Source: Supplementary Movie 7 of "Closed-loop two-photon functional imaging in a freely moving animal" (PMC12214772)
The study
The authors build a two-photon microscope that follows one reference target in real time while a second beam images the surrounding volume, and use it to record from the nervous system of unrestrained Drosophila larvae.

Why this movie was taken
It shows the EL recording as acquired. A second-instar larva expresses jGCaMP8m (green, calcium-sensitive) and mCherry (red, calcium-insensitive reference) in EL interneurons of the ventral nerve cord (VNC); a cluster of EL cell bodies on one side was tracked. Tracking compensates for translation, but no registration or intensity correction is applied; the full scan region is shown. Left: infrared view of the larva with stage motion added back (bar 1 mm), a text label for behaviour, magenta dots marking the path; the white square on the body is a laser artefact. Right: green (top) and red (bottom) fluorescence, each a main XY view with side projections (bar 50 µm); colour bars give photon rate in MHz. Clock in seconds; about 0.09 s per frame.

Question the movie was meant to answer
How do the position, orientation and shape of the labelled tissue, and the green and red signals, behave over time while the larva moves freely, before correction?

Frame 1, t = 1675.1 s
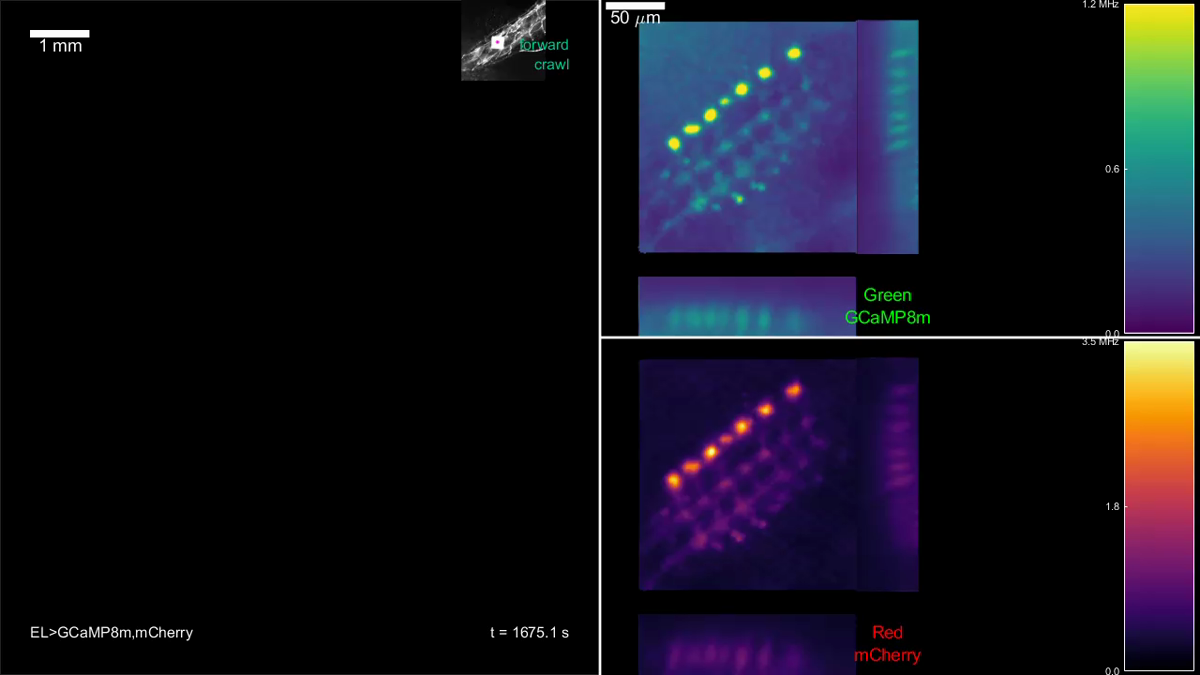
EL interneurons form a segmentally repeated population in the larval nerve cord, with cell bodies clustered laterally and axons that cross the midline into the opposite neuropil. In other work, these excitatory neurons receive proprioceptive input and help keep left and right muscle contractions balanced. During forward crawling, contraction waves normally run from tail to head and the nerve cord is pushed and pulled inside the body, so EL activity must be read from tissue that shifts, turns and deforms. jGCaMP8m reports calcium, which rises with firing, while mCherry should change only with motion, depth or optics. The uncorrected recording tests how far the two can be separated.

The larva is labelled as crawling forward, and its nerve cord lies obliquely, roughly parallel to the visible body. About seven EL clusters line one side as a bright row in both channels, beside a dimmer lattice that is probably neurites and synaptic neuropil. The opposite side is much fainter in mCherry too, so the asymmetry more likely reflects depth, roll or scattering than one-sided activity. The brightest somata are near the top of the jGCaMP8m display range, and a single frame gives no baseline, so it cannot yet show which segments are active.

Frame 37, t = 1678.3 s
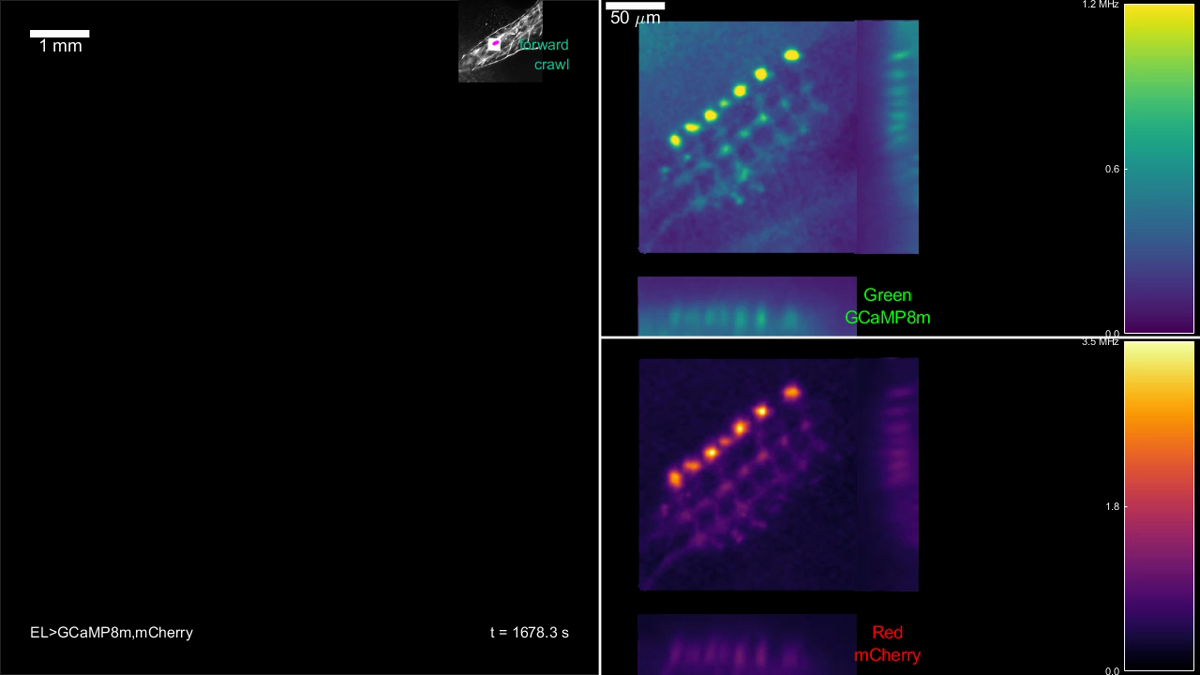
A wave of EL activity starts at one end of the cord and moves along it while the cord itself shortens. jGCaMP8m rises first in neuropil facing the penultimate cluster at the end away from the long neurites (1676.5 s), peaks facing the third and fourth clusters from that end at about 1677.4–1677.9 s, and by 1678.3 s has reached the fifth. Signals at the peaks reach about 1.6–1.9 times their usual level, while mCherry there changes by at most about 15–20%, so calcium entry is the main cause. In other work EL axons turn anteriorly after crossing the midline (PMC8856706), so the long neurites probably point toward the head and this wave probably runs tail to head, as expected for forward crawling.

The somata are harder to read: the penultimate cluster brightens in mCherry too, and its jGCaMP8m is at the display ceiling. The row shortens by about 4% in both channels during the wave, and mCherry fades in the far-side neuropil, consistent with compression and slight roll or a depth shift. The larva hardly advances, so this may be only part of a stride.

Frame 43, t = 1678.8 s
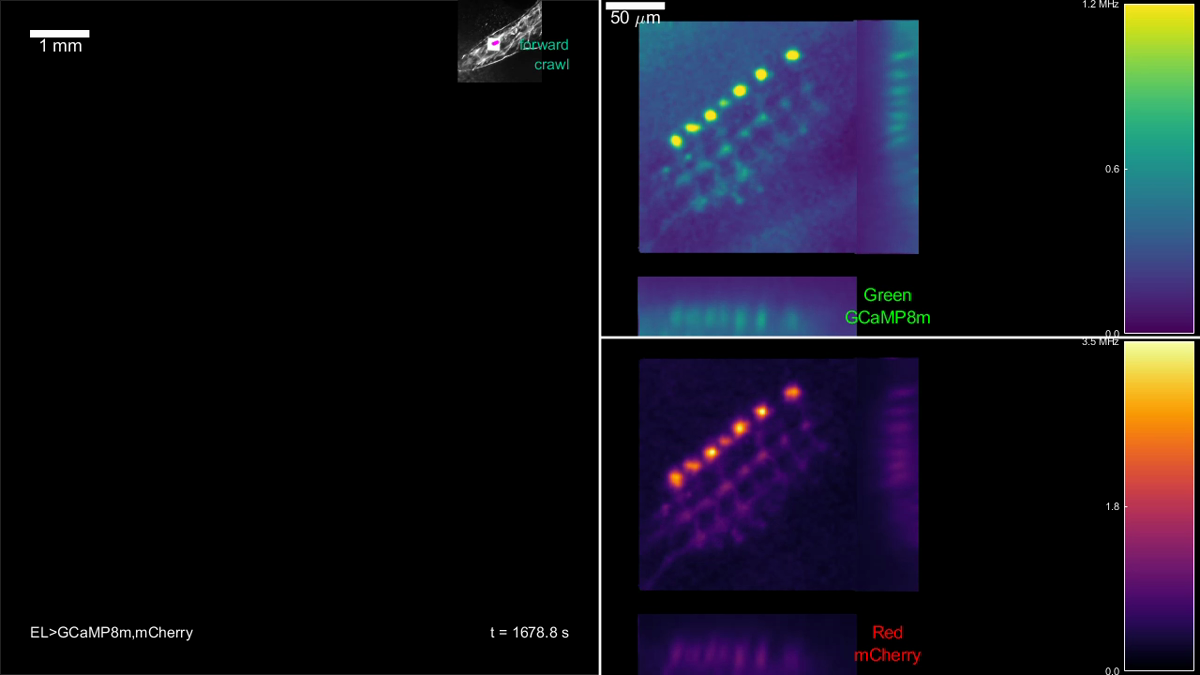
The EL wave moves on toward the presumed head end. Over about 0.5 s, jGCaMP8m falls in neuropil facing the third and fourth clusters from the presumed tail end, stays raised facing the fifth, and climbs by roughly a third beside the two clusters nearest the long neurites. mCherry at those head-end sites hardly changes, so this continues the spread seen a moment ago rather than a general dimming. In fly visual neurons jGCaMP8m fell by half in about 0.14 s (PMC10060165), so the tail-side fall fits a short bout of firing that has ended.

Part of the tail-side fall is not calcium: mCherry also fades in the same lattice, most clearly on the side away from the soma row, so that neuropil has probably rolled or sunk slightly out of best focus. The soma row keeps the same spacing and angle in both channels, so compression along the cord has paused at its shortest. The somata stay at the jGCaMP8m display ceiling, hiding any modest change there. The larva, though labelled as crawling, has barely advanced.

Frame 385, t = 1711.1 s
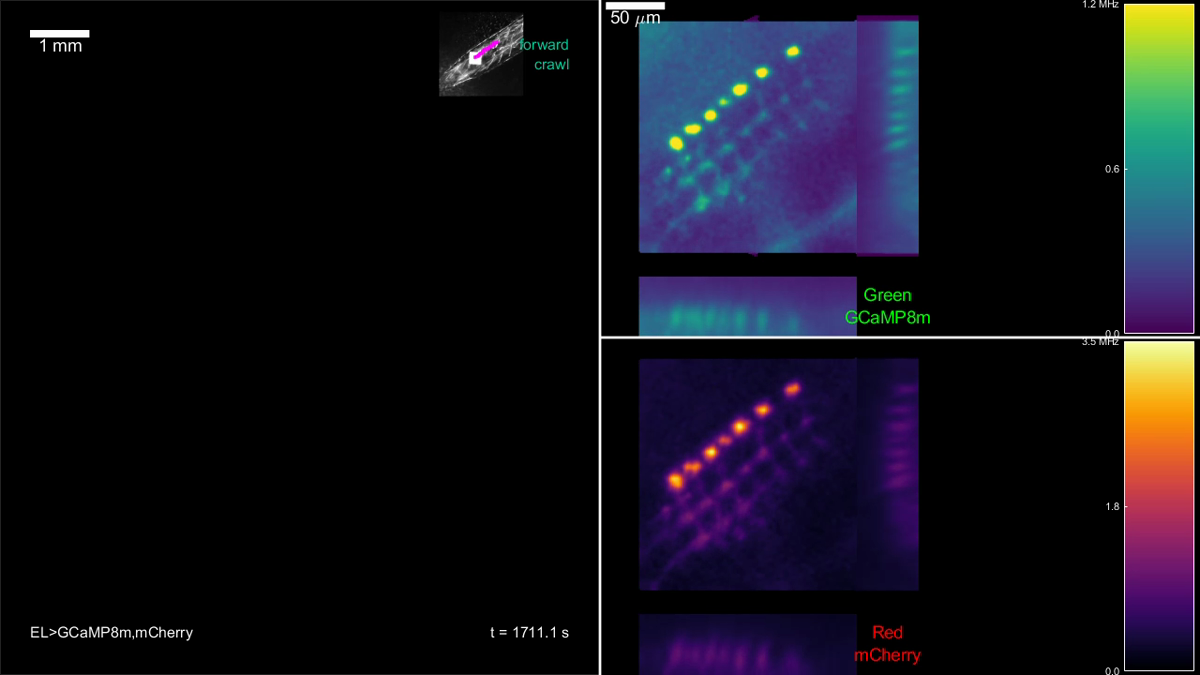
The larva has now crawled about 0.4 mm in 32 s, and EL neurons fired in repeated waves that run tail to head. Travel is in the direction the long EL neurites point, which supports those neurites ascending toward the head. jGCaMP8m peaks in neuropil facing the third and fourth clusters from the tail at about 1687.3, 1693.4, 1702.7 and 1709 s, and each time head-end neuropil brightens roughly 2 s later. mCherry shows no matching sequence. The waves are 6–9 s apart, which fits such slow progress.

Between waves, near 1682 and 1697 s, the cord slips back slightly; at the first of these the front of the body is visibly drawn in. Near-side neuropil then dims and far-side neuropil brightens in both channels, so the cord rolls or changes depth.

The soma row shortens as tail-side neuropil fires and re-extends as the wave reaches the head, between about 94 and 100 µm, so its length now reflects stride phase more than lasting recovery.

jGCaMP8m is now brightest at the head end and dim toward the tail, with mCherry there near its usual level: the last wave has just arrived. A diffuse band beyond the lattice, strong in green and barely present in mCherry, is probably autofluorescent non-neural tissue.

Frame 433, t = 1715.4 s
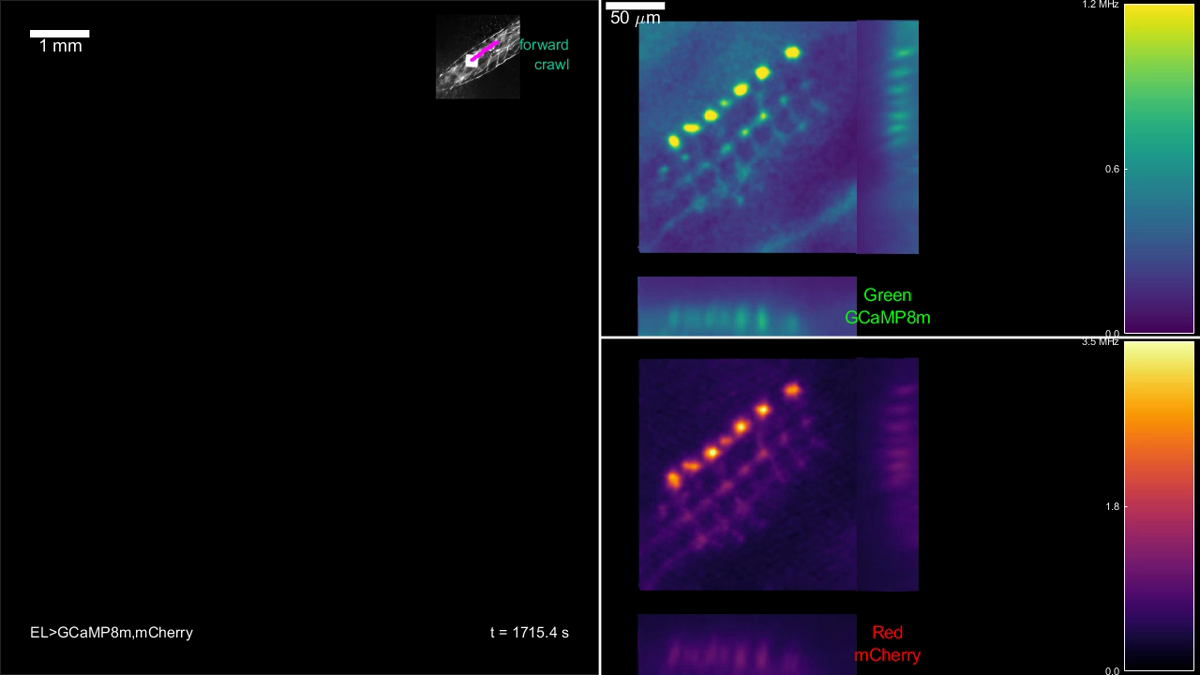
One forward wave of EL activity finishes at the head end and the next starts at the tail. jGCaMP8m in head-end neuropil falls to its usual level within about half a second, while mCherry there holds, so the earlier head-end brightness was calcium.

From about 1714.0 s jGCaMP8m rises in neuropil facing the penultimate and third clusters from the tail, the third peaks near 1714.9 s, and by 1715.4 s the fourth is the brightest. These sites reach about 1.7–1.9 times their usual level while mCherry there rises by only about 10–15%, and the green side projection shows the same rise. They are the segments that led the wave at 1678.3 s, so the same part of the cord is recruited again about 6 s after the previous wave. Proprioceptive drive from contracting tail segments could cause this.

The soma row first lengthens to about 100 µm, near 1712.6 s, then shortens by about 3% as the tail-side neuropil fires, so cord compression and tail-side activity go together here. The larva advances by less than 0.1 mm.

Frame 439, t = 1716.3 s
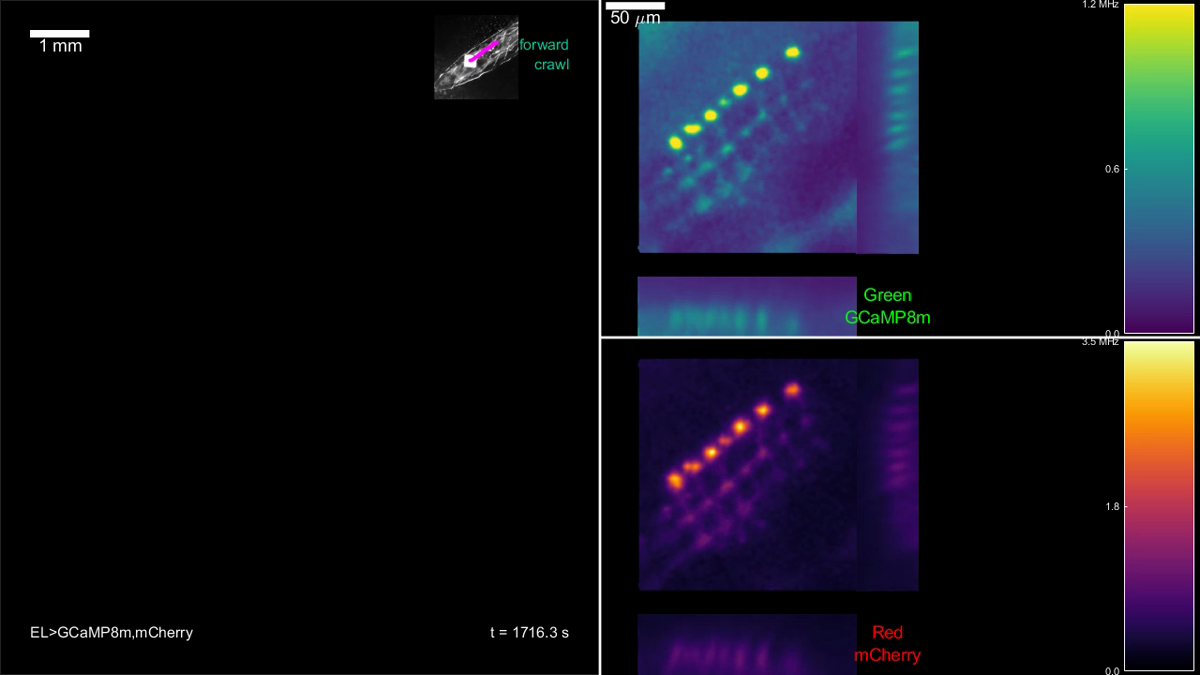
EL activity moves headward from the tail-side segments that have just fired, as a forward wave passing along the cord. Within 0.9 s, jGCaMP8m facing the third cluster from the tail falls from about 1.5 times its usual level to below it, the fourth follows, and the fifth is brightest at about 1715.8 s. By 1716.3 s the two headmost segments are about 20–50% brighter than at the start. mCherry at the head end rises by only about 10–20%, so the front is mainly calcium. Counting from the first tail-side rise near 1714.0 s, the wave has taken a little over 2 s to cross the imaged cord. Its fast decline behind the front fits clearance of calcium after a short burst.

mCherry in the tail-side varicosities also falls by about a quarter, and the far-side tail-end lattice fades in both channels, so slight roll or sinking exaggerates the drop there. The soma row stays near its shortened length, and the larva advances only a few hundredths of a millimetre.

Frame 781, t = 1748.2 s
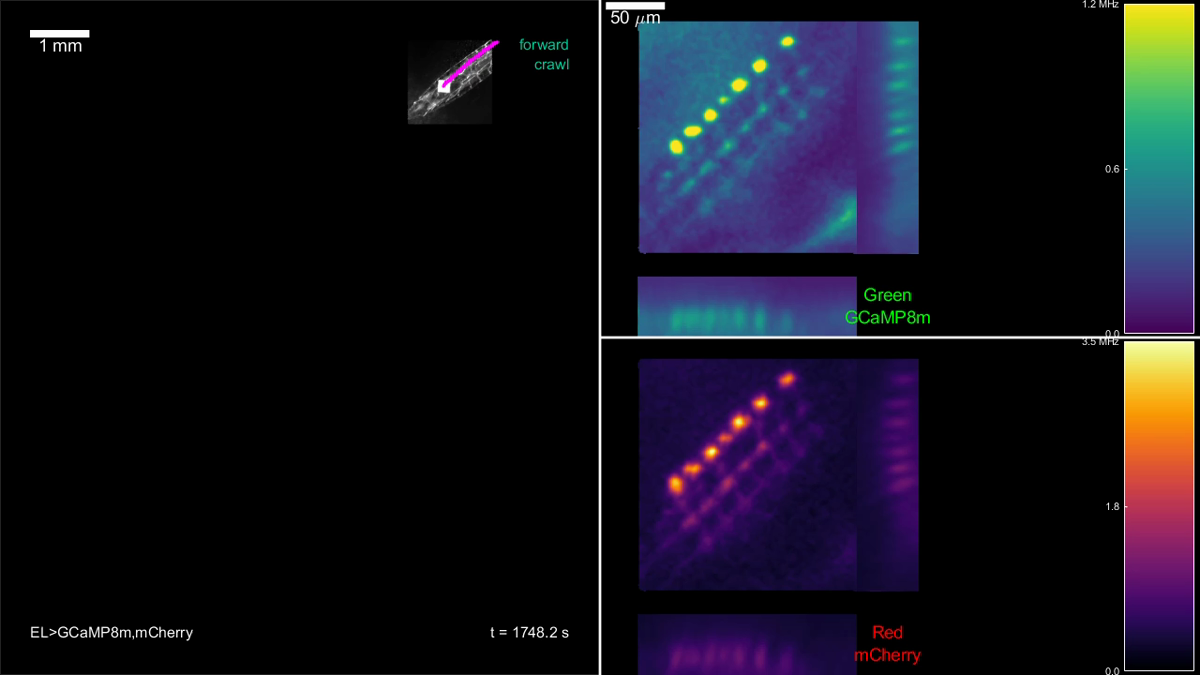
The larva keeps crawling slowly headward, about 0.6 mm in 32 s and mostly in the later part, and EL waves become more frequent. After the previous wave reaches the head, new tail-to-head waves start at about 1724.8, 1729.9, 1736.0, 1740.2 and 1745.4 s, and another is rising at the tail now. Each lights neuropil facing the penultimate to fourth clusters from the tail and then the head end some 2 s later, while mCherry stays much flatter. The intervals shorten from about 5–6 s to 4–5 s as the pace roughly doubles.

Near 1721 s the larva interrupts crawling: the front of its body is drawn in, the cord slips back slightly, and far-side neuropil brightens while near-side neuropil dims in both channels. That is roll or a depth shift rather than firing. The soma row turns by about 3° at this moment, and ends about 5° steeper in all, so steering begins with the pause and continues gradually.

The row swings between about 95 and 101 µm with the strides, so the longer row at the end is a stride phase rather than lasting stretch. The diffuse green band beyond the lattice strengthens with little mCherry counterpart, probably gut or fat body sliding past the cord.

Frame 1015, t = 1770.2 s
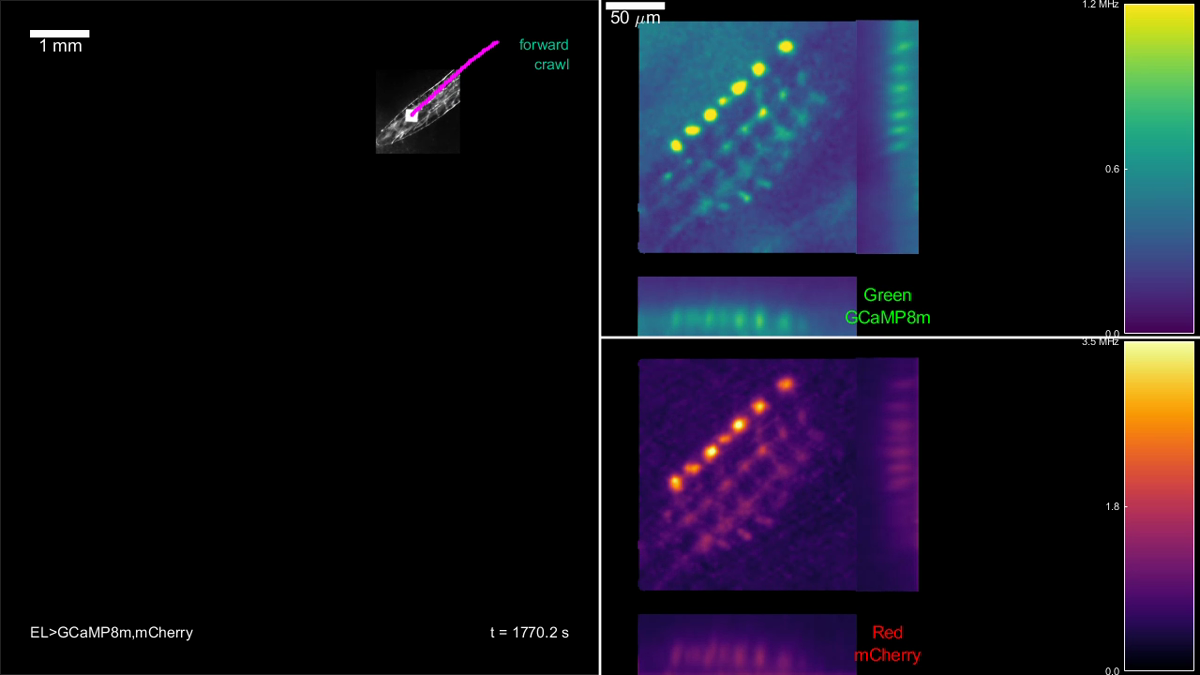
EL neurons fire in six more tail-to-head waves as the larva crawls steadily headward by about 0.7 mm, nearly twice its previous pace. jGCaMP8m peaks in neuropil facing the penultimate to fourth clusters from the tail at about 1749.1, 1754.3, 1757.5, 1762.7 and 1765.5 s and again now. After each earlier peak it fades there within a second and head-end neuropil brightens. mCherry in the same sites changes far less in most cycles, so calcium is the main cause. Intervals are 3–5 s, shorter than before, as expected if larger speed comes from more frequent strides.

The last wave is the least clean. The far-side lattice sharpens in both channels, as if the cord had rolled back into focus, and mCherry rises even outside the cord, so a general optical gain inflates it.

The soma row shortens by about 3–6% in each stride and re-extends, between roughly 95 and 101 µm. It is short now because tail-side neuropil is firing, and it has turned back only slightly. The diffuse green band fades within a few seconds while the EL lattice stays, consistent with non-neural tissue sliding past.

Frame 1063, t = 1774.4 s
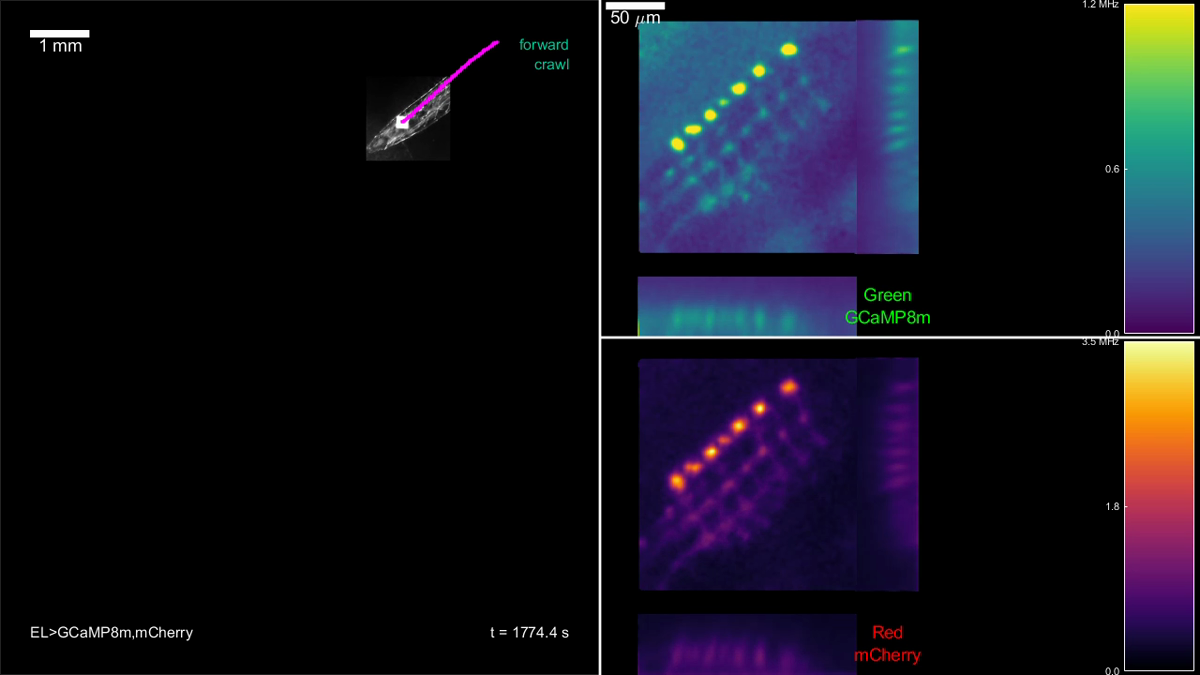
One EL wave runs out at the head and a second crosses the cord. jGCaMP8m facing the third cluster from the tail fades by about 1771.6 s, when head-end neuropil is at its brightest. At 1773.0 s the segment facing the penultimate cluster leads again, by 1773.5 s the third and fourth are both bright, the fifth is raised at about 1773.9 s, and head-end neuropil is brightest now while the tail side is dim. mCherry rises by up to about 30% at the tail-side peak, much less than jGCaMP8m, so calcium is the likelier main cause. The two tail-side peaks are about 3 s apart, a plausible stride period.

The far-side lattice fades in both channels, partly reversing its earlier sharpening, so slight roll or depth change contributes. The mCherry rise outside the cord has also reversed, fitting a transient optical effect.

The soma row is shortest near 1771.1 s, just after the first tail-side peak, lengthens by about 4% by 1772.1 s as activity sits at the head, and shortens again with the second wave. Its angle changes only slightly. The larva advances about 0.2 mm headward.

